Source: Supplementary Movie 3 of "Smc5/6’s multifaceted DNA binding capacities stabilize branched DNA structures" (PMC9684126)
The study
The authors hold single λ DNA molecules (48.5 kbp) between two optically trapped beads (4.89 µm) and image fluorescent budding yeast Smc5/6 on double-stranded DNA, single-stranded DNA and junctions between them. No cells are filmed; the proteins are purified.

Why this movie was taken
The tether goes from low force (about 5 pN, duplex DNA) to high force (about 60 pN), where strands peel from internal nicks or untethered ends. Green: 20 nM Cy3-Smc5/6. Red: 10 nM LD650-labelled E. coli SSB, used because it wraps free but not tensioned single-stranded DNA. ATP is not stated for this movie; the matching figure is without ATP. Single panel of continuous 2D confocal scans; axes in µm (about 34 wide, 2.5 high); printed clock 0 to 111.95 s, about 1 s per frame. The wide patches about 5 µm across are presumably the beads. Black rows in the last frame look like an incomplete scan.

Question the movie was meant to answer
Where and when do the green and red signals appear along the DNA as it is stretched, and how do they relate to each other?

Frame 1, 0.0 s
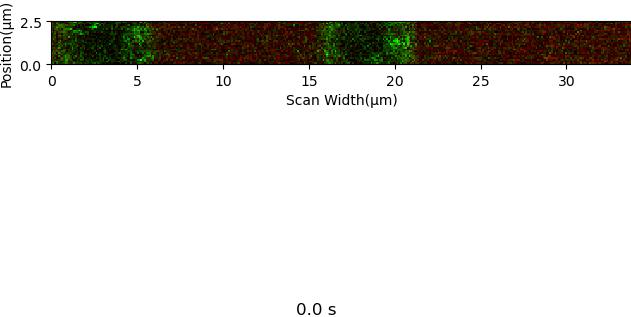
The system is one λ DNA molecule, 48.5 kbp and about 16.5 µm long when fully extended, tethered between two beads in a solution of Cy3-Smc5/6 and LD650-SSB. Smc5/6 is a ring-forming SMC complex that helps preserve chromosomes during replication and recombinational repair, where duplex, single-stranded DNA and their junctions lie side by side. Stretching recreates that mixture: near 60 pN, strands can peel from nicks or free ends, leaving one strand under tension and the other loose. SSB should wrap the loose strand and so mark where peeling has occurred. The experiment asks whether Smc5/6 binds along the duplex or prefers the sites that peeling exposes.

For now, the DNA is probably a slack, intact duplex. The facing bead edges are only about 10 µm apart, well short of its contour length, which would imply a force below even the nominal 5 pN. Neither protein forms a distinct focus or line between the beads. SSB gives only a diffuse haze, equally present beyond the second bead, as expected for free protein with no loose strand to wrap. The Cy3-channel signal is strongest at the bead margins, probably from Smc5/6 stuck to their surfaces or bead autofluorescence. A few bound complexes could be missed, because slack DNA moves during scanning and may leave the thin imaged strip.

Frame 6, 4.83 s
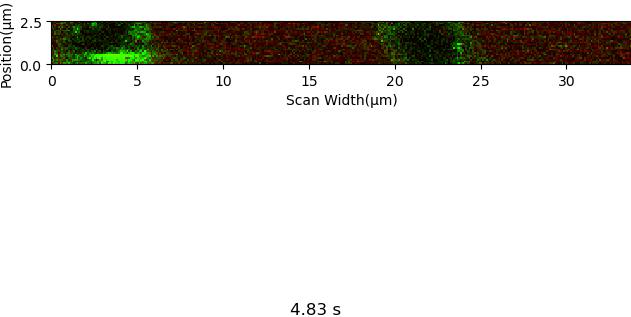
The tether is now being extended, but this mostly straightens the DNA's thermal coils and should not yet strain base pairs. From about 1 s one bead moves steadily away at roughly 1 µm/s, widening the gap from about 10 to 14 µm. That is still only about 85% of the contour length, where naked λ duplex is expected to resist with about 1 pN, far below the force needed for peeling.

SSB accordingly stays a uniform haze with no focus between the beads, giving no sign of exposed loose strand. Smc5/6 also forms no distinct spot or line on the DNA, so straightening the duplex has not revealed any stably bound complexes.

An intense Cy3 flare begins in the last rows of this scan, over the stationary bead rather than the tether. It is probably an Smc5/6 aggregate drifting into or sticking in the trap, not DNA binding.

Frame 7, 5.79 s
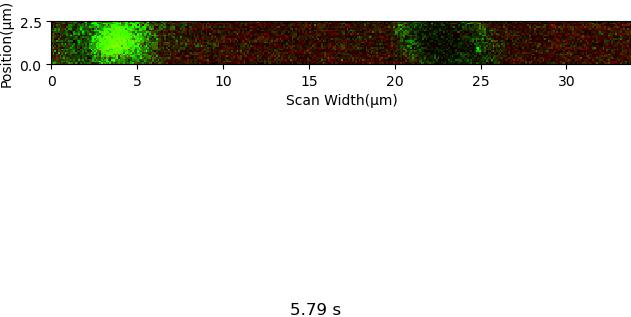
The DNA is still being drawn straight as duplex, and neither protein has visibly bound it. The moving bead has gone about another 1 µm, opening the gap to roughly 15 µm, about 90% of contour length. Naked λ DNA at that extension is expected to pull back with only about 2 pN, so the strands should remain paired. SSB accordingly stays a diffuse haze with no focus, and Smc5/6 forms no distinct spot or line along the tether.

The Cy3 flare on the stationary bead is now a blurred patch about 3 µm wide, centred on the bead rather than on its DNA-facing edge, and a weaker rise in the LD650 channel comes with it. An out-of-focus aggregate caught by the laser trap would explain this, either Smc5/6 with some light leaking into the second channel or a mixed clump; other fluorescent debris is possible. It is not evidence of Smc5/6 loading onto DNA.

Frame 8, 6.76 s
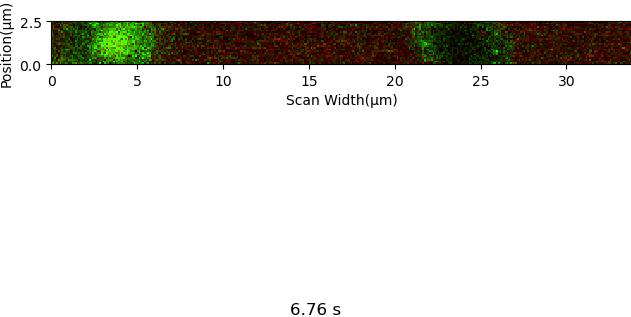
The DNA is nearing the end of its easy straightening and still appears to be bare duplex. The moving bead has gone roughly another 1 µm, opening the gap to about 15.8 µm, or some 96% of contour length. Naked λ duplex there should pull back with about 10 pN, so the tether has probably just passed the nominal 5 pN low-force state but is far below what peels strands. SSB remains a diffuse haze without a focus, and the scattered Cy3 pixels between the beads form no line or lasting spot, so there is no sign of stable Smc5/6 binding to the duplex.

The Cy3 flare on the stationary bead has dimmed within one scan but stays over the bead. This fits an aggregate drifting out of focus or bleaching better than Smc5/6 moving onto the tether, since no Cy3 signal builds up on the adjoining DNA. The fainter Cy3 rim on the other bead travels with it, as expected if that signal belongs to the bead surface.

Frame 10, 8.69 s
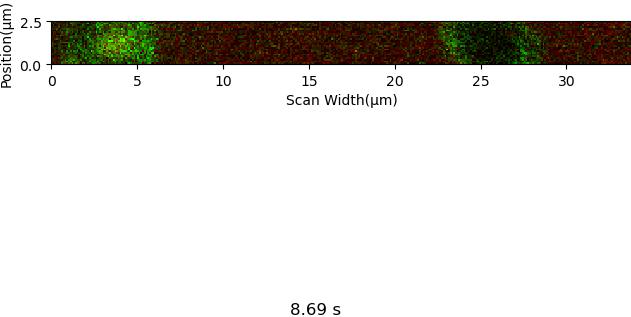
The DNA has been pulled taut and has probably just entered its overstretching range, yet neither protein has visibly bound it. The gap passes the contour length at about 7.7 s and reaches roughly 17.8 µm by 8.69 s, some 8% beyond it. Naked λ duplex cannot be drawn that far by elastic strain alone, so the force is probably already near the 60–65 pN plateau, although a few tenths of a micrometre in bead position matter here. SSB nevertheless remains a diffuse haze with no focus. Strand release has therefore either not begun or exposed too little loose strand for SSB to find within a scan; some of the extra length may still be stretched but base-paired DNA. Smc5/6 forms no lasting spot or line on the taut duplex.

On the stationary bead, the Cy3 patch keeps fading in place while its LD650-channel component hardly changes. That makes a pure Smc5/6 aggregate less certain; a mixed protein clump or broadly fluorescent debris is also possible.

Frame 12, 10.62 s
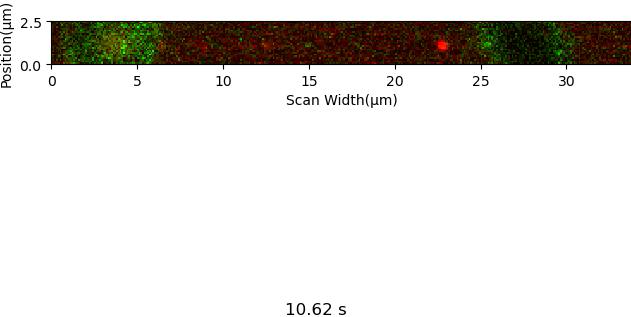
The duplex has begun to peel, and SSB has wrapped the strand released near the moving bead. A compact SSB focus first appears at 9.65 s, about 1.5 µm from that bead, with the gap near 18.7 µm, some 13% beyond contour length. The force is therefore probably on the overstretching plateau near 60 pN. SSB comes off single strands pulled at only about 10 pN [PMC4582245], so this focus must report loose strand rather than the strand carrying the load.

By 10.62 s the gap is about 19.6 µm, but the focus has stayed almost in place while the bead moved on, leaving some 2.5 µm between them. A fixed site on intact duplex so near the bead would have travelled with it. The intervening DNA is therefore probably lengthening, tensioned single strand, with the collapsed partner gathered by SSB at the retreating junction. Much fainter SSB spots farther along the tether may be small peels at nicks.

Smc5/6 has not visibly joined the SSB focus, so loose-strand exposure precedes any detectable Cy3 binding; slow loading at 20 nM could explain the lag.

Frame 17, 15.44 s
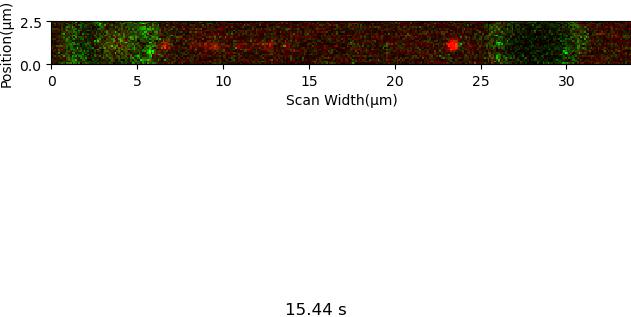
The tether is now held in a partly peeled state; SSB fills in loose strand at several sites and Smc5/6 gives its first faint sign. The moving bead stops by 11.6 s, with the gap near 20 µm, about 20% beyond contour length. The bright SSB focus shifts about 0.6 µm along with the bead's last step, then stays some 2.5 µm from it, so this junction stalls once pulling ends. By a rough estimate, its tensioned strand supplies only about a third of the added length.

Other peels probably supply part of the rest. Toward the stationary bead, SSB builds up as a spot beside the bead and a patchy line at roughly 8–13.7 µm on the scan axis, probably at nicks, though melted bubbles are possible.

A weak Cy3 spot lies on the tether line between the bright SSB focus and the moved bead, where SSB is nearly absent. It is about 1 µm from the focus at 12.55 and 13.51 s and within 0.4 µm at 14.48 and 15.44 s. This is probably one or a few Smc5/6 complexes on the tensioned strand, perhaps moving toward the junction, though separate brief bindings would look the same.

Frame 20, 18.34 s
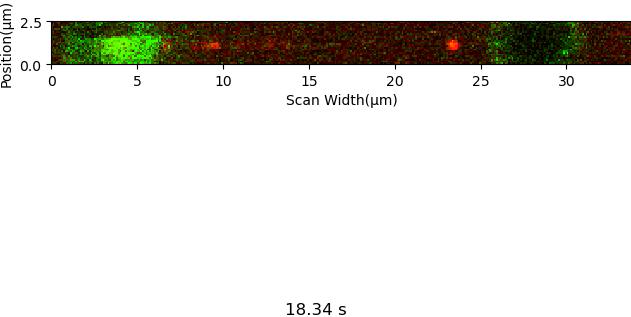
Smc5/6 now arrives where the DNA has peeled. The weak Cy3 spot last seen just bead-side of the bright SSB focus is undetectable at 16.41 s; at 17.37 s a stronger one overlaps the focus, still slightly toward the bead, and at 18.34 s it is centred on it. Successive scans make this the first credible Smc5/6 binding at the SSB focus itself, probably one or a few complexes at the junction or on adjoining single strand. One reading is that complexes on the tensioned strand reached the junction and were held there; fresh binding from solution fits as well. SSB was already at this site about 8 s earlier, so co-localization clearly follows strand exposure.

The focus stays about 2.5 µm from the now-still bead, so peeling there remains stalled. Nearer the stationary bead, part of the patchy SSB line resolves into spots around 8.2 and 9.4 µm, consistent with SSB compacting short loose strands.

A second Cy3 flare begins partway through the last scan, confined to the stationary bead: probably another trapped aggregate, not tether binding.

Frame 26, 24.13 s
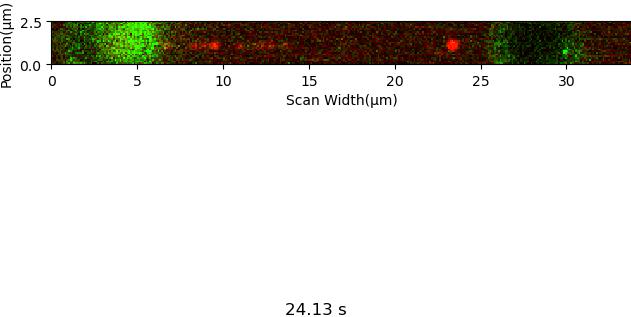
The stretched DNA is now in an almost stable, partly peeled state: SSB holds the same loose-strand sites while Smc5/6 appears there only weakly. The main SSB focus stays about 2.5 µm from the now-still bead, so that junction neither advances nor re-anneals detectably. The smaller SSB sites persist beside the stationary bead, around 8.2 and 9.4 µm, and as a patchier stretch from about 11 to 13.7 µm. The one beside the stationary bead creeps about 0.1 µm away from it, a first hint that peeling may still be advancing at that end.

The main focus keeps some Cy3 signal in most scans to about 23 s, which strengthens the case for Smc5/6 there, but it looks almost purely SSB at 24.13 s. Bleaching, unbinding or photon noise could explain that. Cy3 pixels also recur at the 9.4 µm SSB spot, perhaps brief or sparse binding at a second peel; those beside the stationary bead are unreliable within the flare's glow. No Cy3 line forms along SSB-free DNA. The flare fades slowly over the bead.

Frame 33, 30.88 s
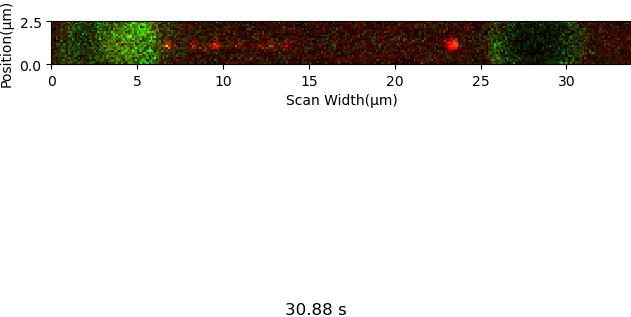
The peeled state persists, and Smc5/6 now looks more likely to be bound at the SSB site beside the stationary bead. SSB there becomes a more distinct spot, and compact Cy3 signal overlaps it in several scans, most clearly near 27 s. The flare over that bead fades meanwhile, so its glow alone no longer explains the overlap as easily. One or a few Smc5/6 complexes on a short peel near the DNA's attachment is the likelier reading, though spillover from the bead still adds uncertainty. The SSB spot continues to creep from the bead, to about 6.7 µm, while the bead itself does not move, which fits slow further peeling at that end.

At the 9.5 µm spot, Cy3 signal recurs until about 29 s, then nearly disappears while SSB remains. Smc5/6 unbinding, dye blinking or low photon counts could all cause this. The main SSB focus keeps its place with only weak, intermittent Cy3 signal, so more SSB has not meant more Smc5/6. SSB may even compete for the strand, but that is a guess.

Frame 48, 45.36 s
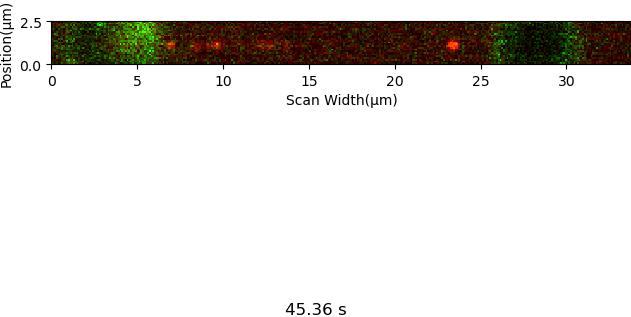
The partly peeled DNA is slowly redistributing its peels, while Smc5/6 starts to build up at the main one. The main SSB focus stays about 2.5 µm from the still bead, but its averaged Cy3 signal roughly doubles, from weak before 34 s to a fairly steady higher level by about 40–45 s. More Smc5/6 bound at or beside that junction is the simplest reading.

The SSB spot beside the stationary bead moves farther from it, to about 6.85 µm, and the 9.5 µm spot shifts the same way by less than 0.1 µm. Because both beads and the main focus stay put, the DNA next to that bead must be lengthening while some between these spots and the main focus shortens. Peeling may thus be advancing at that end as short peels elsewhere partly re-anneal.

Cy3 signal at 9.5 µm fluctuates, strongest at 32.81 and 41.5–42.5 s, and weak Cy3 also gathers at the SSB sites near 12.6 and 13.6 µm. The SSB-free DNA from about 14 to 22.5 µm, presumably mostly duplex, carries no lasting Cy3, and neither does the probably tensioned strand beyond the main focus. Smc5/6 therefore favours junctions or nearby loose strand, which this resolution cannot separate.

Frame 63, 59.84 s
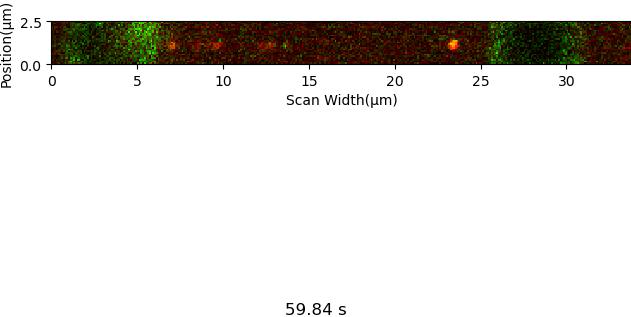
Smc5/6 keeps accumulating at the main peeled site, although that junction is no longer moving. The main SSB focus stays about 2.5 µm from the still bead. Its Cy3 signal climbs gradually through the interval, by about half, with scan-to-scan flicker, while its SSB signal slips by about a tenth. No new strand is being exposed there, so the likelier cause is additional Smc5/6 binding to a junction or strand exposed over 40 s earlier. Because LD650 dims as Cy3 rises, relief of energy transfer from Cy3 to nearby LD650 could contribute, so the number of complexes is uncertain.

Beside the stationary bead, the SSB spot creeps a little farther, to about 6.9 µm, and appears to stop by about 55 s; it keeps its Cy3 overlap. SSB fades near 11 and 13.6 µm but not at 12–13 µm, so some short peels may be closing, though bleaching could contribute. Weak Cy3 recurs near 12.7 and 13.6 µm and fluctuates at 9.5 µm. A faint Cy3 patch near 17.5 µm at 55.01 s does not last, so SSB-free DNA still shows no stable Smc5/6.

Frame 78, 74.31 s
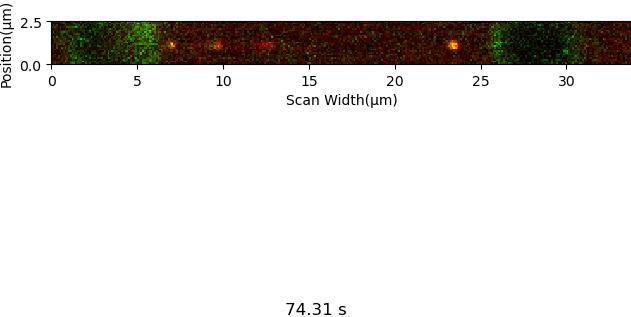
Smc5/6 continues to build up at the two SSB sites nearest the beads, while the peeled DNA itself stays nearly unchanged. The main SSB focus remains about 2.5 µm from the still bead and carries Cy3 signal throughout, rising until about 67 s and strongest in the scan at 71.42 s. Its SSB signal falls slowly while the free SSB haze stays constant, so bound LD650 is bleaching or some SSB is leaving. Continuous scanning should bleach Cy3 too, so its rise suggests net binding, with relief of energy transfer to LD650 as a possible contribution.

The spot beside the stationary bead, which has stopped creeping, becomes more Cy3-rich, most clearly from about 69 to 74 s. Its SSB signal holds and the flare is now largely gone, so accumulation of Smc5/6 there is more likely than spillover or LD650 loss.

The 9.5 µm spot stays mainly SSB with fluctuating Cy3. The SSB patch near 12.5 µm carries little Cy3, while weak Cy3 near 13.5 µm persists on average even as SSB there fades. Exposed strand alone therefore does not predict how much Smc5/6 collects, and the SSB-free DNA between about 14 and 22.5 µm still shows no stable Cy3 signal.

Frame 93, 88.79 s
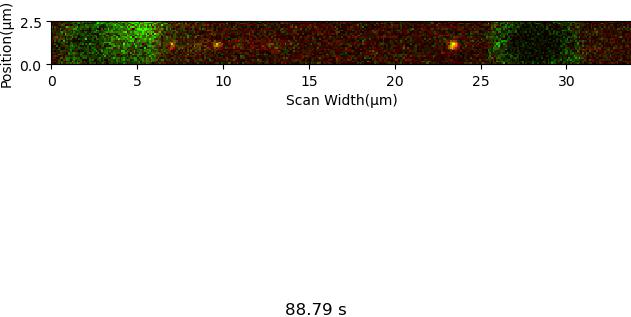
The main junction remains stalled, and Smc5/6 stays associated with it while beginning to gather at a second peel. The SSB focus near the moved bead keeps its place about 2.5 µm away. Its Cy3 signal dips somewhat between about 78 and 84 s, then recovers from 84.9 s, which fits several complexes staying bound, or exchanging, on an already exposed site.

Beside the stationary bead, Cy3 fluctuates from scan to scan but on average stays near the level it reached by 74 s, with little change in SSB. Smc5/6 there seems to be retained rather than to be still accumulating. At 9.5 µm, SSB dominates until about 83 s; Cy3 is then stronger in each scan from 85.9 to 88.79 s, roughly 1.5–2 times its earlier average, which suggests new loading as SSB starts to dim.

SSB near 12–13 µm holds its level. A third Cy3 flare, under way by 84.9 s, covers the stationary bead and makes Cy3 right beside it less reliable, but cannot explain the rise at 9.5 µm, well away from the bead. SSB-free duplex still holds no lasting Smc5/6.

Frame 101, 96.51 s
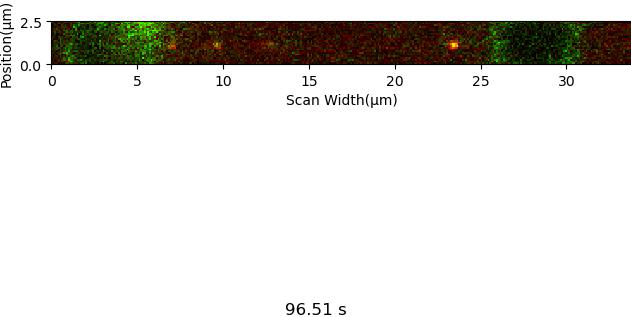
The main junction stays stalled, but the balance of proteins on the other peels is shifting from SSB toward Smc5/6. The SSB focus near the moved bead keeps its place and carries a steady average Cy3 signal, with SSB looking dominant at 92.65 s before the mixture returns. A change that reverses within a scan or two fits dye blinking, photon noise or exchange of a few Smc5/6 complexes better than wholesale unbinding.

At 9.5 µm, Cy3 drops at 91.69 s but is strong again from 92.65 s to the end, about twice its level of 10 s or more before, while SSB there fades. That supports lasting Smc5/6 gain, with LD650 bleaching or relief of energy transfer possibly exaggerating it. The spot beside the stationary bead also dims in SSB while its averaged Cy3 holds. SSB near 12–13 µm is weaker by about a quarter, from bleaching or partial loss.

Weak Cy3 appears on the probable tensioned strand, about 0.8–1 µm bead-side of the main focus, most clearly at 92.65 and 95.55 s. It comes and goes but recurs on the tether line, so a few Smc5/6 complexes probably visit this SSB-poor strand.

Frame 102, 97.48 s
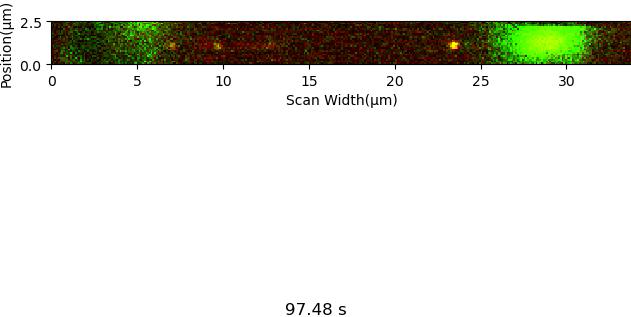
The peeled DNA does not visibly change over this scan, but the main junction gains Cy3 as a new flare appears on a bead. The intense Cy3 flare, absent at 96.51 s, covers the bead that was moved earlier. All previous flares were on the stationary bead, so this one supports fluorescent particles, probably Smc5/6-containing aggregates, being drawn from solution into either trap rather than anything specific to one DNA end. Its centre also has LD650-channel signal, which could mean co-aggregated SSB but could equally be Cy3 leaking into that channel at such brightness.

The tether survives: the SSB focus stays about 2.5 µm from this bead, and the SSB sites beside the stationary bead, at 9.5 µm and near 12–13 µm keep their places. The main focus is brighter in Cy3 than in any earlier scan. The DNA on its far side from the flare shows no matching rise, so broad spillover is unlikely, but one scan cannot separate new binding from a fluctuation. Weak Cy3 also lies on the probable tensioned strand, at a position where it appeared in preceding scans, so it need not have come from the bead.

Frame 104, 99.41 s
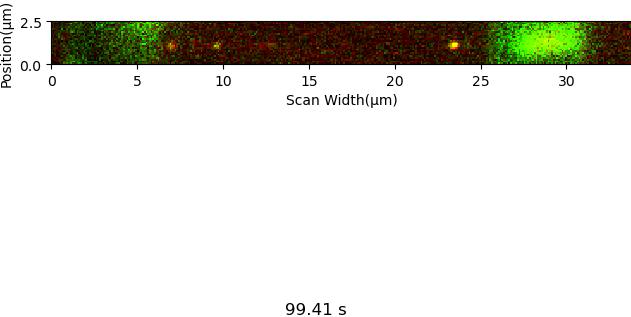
Smc5/6 appears to have stepped up at the main junction, while the tether remains in its stalled, partly peeled state. The main SSB focus stays about 2.5 µm from the moved bead, and its Cy3 signal holds in each scan about a third above its average before the flare. The rise came with the flare but does not fade with it over these 2 s, which favours one or a few extra complexes over spillover. The 9.5 µm spot now carries about as much Cy3 as SSB signal, continuing its earlier shift, while the spot beside the stationary bead looks richer in SSB at 99.41 s, within its flicker. SSB near 12–13 µm remains faint.

The flare on the moved bead begins to dim and contract in place, as earlier flares did on the other bead, which fits a trapped aggregate bleaching or drifting out of focus. Weak Cy3 remains on the tether line between it and the main focus, as before the flare. Nothing seen shows whether Smc5/6 passes along that strand to the junction or binds from solution.

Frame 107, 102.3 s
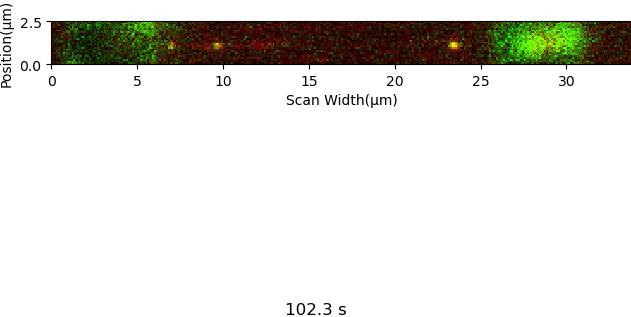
The peeled tether stays stalled, with Smc5/6 and SSB still together at the same sites. The main SSB focus remains about 2.5 µm from the moved bead and keeps its raised Cy3 signal in every scan, although the nearby flare has dimmed further, so the gain is not simply its glow. The 9.5 µm spot varies from scan to scan but keeps clear Cy3 throughout, and the spot beside the stationary bead still flickers, so neither shows further net loading over these 3 s. SSB is still traceable as a faint line to about 13 µm, arguing against complete loss of those shorter exposed strands.

A small Cy3 spot at about 18.4 µm, on the tether axis where SSB is absent, appears only at 101.34 s. It could be a brief Smc5/6 encounter with duplex, or a passing molecule or noise; it is not stable binding.

The flare on the moved bead keeps fading and becomes uneven, consistent with a trapped aggregate bleaching or shifting. Cy3 on the strand between it and the main focus is weaker than a few scans earlier.

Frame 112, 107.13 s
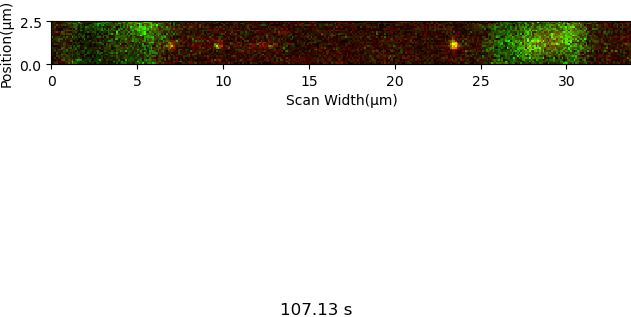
The peeled DNA stays stalled, and Smc5/6 and SSB show no net gain or loss at any site over these 5 s. The main SSB focus remains about 2.5 µm from the moved bead and carries strong Cy3 signal in every scan. The 9.5 µm spot keeps its newer, Cy3-rich balance, and the spot beside the stationary bead only flickers. SSB near 12–13 µm is again traceable as a short line by 107.13 s, so those shorter exposed strands still hold some SSB. The Cy3 spot seen once near 18.4 µm does not return, which fits a brief encounter or noise rather than stable duplex binding.

The flare on the moved bead fades by about a third while the main focus does not. If bleaching dims the flare, Smc5/6 at the focus is either being replaced from solution or bleaching more slowly; the trapping laser can accelerate bleaching at a bead. Alternatively, the aggregate is simply leaving focus. Its LD650-channel part fades more slowly than its Cy3, so leakage of Cy3 light alone does not explain that part; co-aggregated SSB or other fluorescence is likelier. Weak Cy3 shows once more on the strand toward that bead at 104.3 s, too briefly to show transfer.

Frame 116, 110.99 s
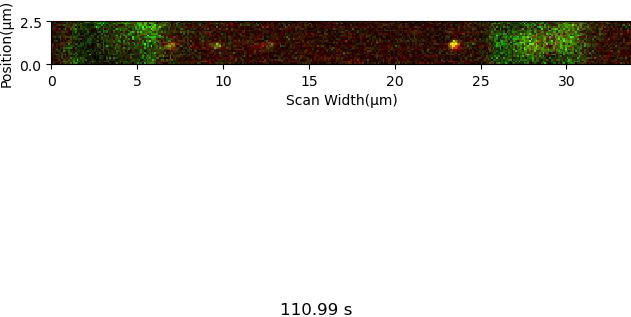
The tether ends much as it has been for the last 10 s: a stalled, partly peeled DNA with Smc5/6 sharing the SSB-marked sites and no clear net change over these 4 s. The focus about 2.5 µm from the moved bead stays put and carries both proteins in every scan. The 9.5 µm spot carries comparable Cy3 and SSB signals, the spot beside the stationary bead flickers, and faint SSB near 12–13 µm persists with weak Cy3. The flare on the moved bead keeps dimming slowly.

The low-force phase was a short test of duplex binding, under 10 s. Yet in a companion recording with ATP and no SSB, the same concentration of Smc5/6 coats equally slack duplex within about 3 s, so bare duplex here may reflect those conditions rather than a general inability to bind. Within this molecule, the duplex between about 14 and 22.5 µm gathered no lasting Cy3 in about 100 s while peeled sites did. High tension might itself disfavour duplex binding, however, and junction and loose strand remain unresolved. The tensioned strand beyond the main focus was not wholly bare either, since weak Cy3 visited it soon after peeling and again late on.

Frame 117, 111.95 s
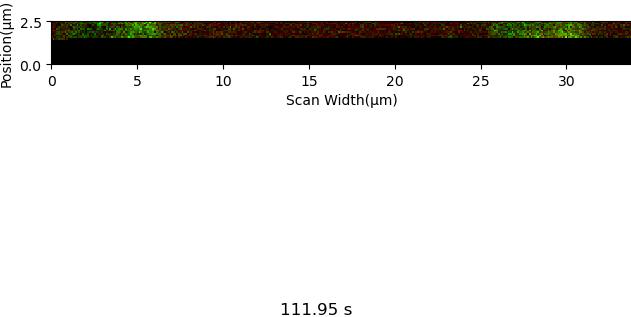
The last scan says nothing new about the proteins on the DNA. It stopped before reaching the tether axis, which lies near 1.1 µm, and covered only the strip above about 1.5 µm. The missing SSB and Smc5/6 foci are therefore unscanned, not unbound. Both beads keep their places about 20 µm apart, so the DNA was probably still held in its peeled state, although a break could not be seen here.

The last evidence on binding is thus the 110.99 s scan, where Smc5/6 still shared the main SSB-marked site. Across the movie, SSB appeared first, once the DNA was stretched past its contour length; faint Cy3 followed about 3 s later on the adjoining strand, and Smc5/6 became clear at the SSB focus about 8 s after SSB. That order fits Smc5/6 binding DNA that peeling exposes. It does not show that SSB recruits it, because SSB was always present and both may simply bind the same newly exposed region at different rates.

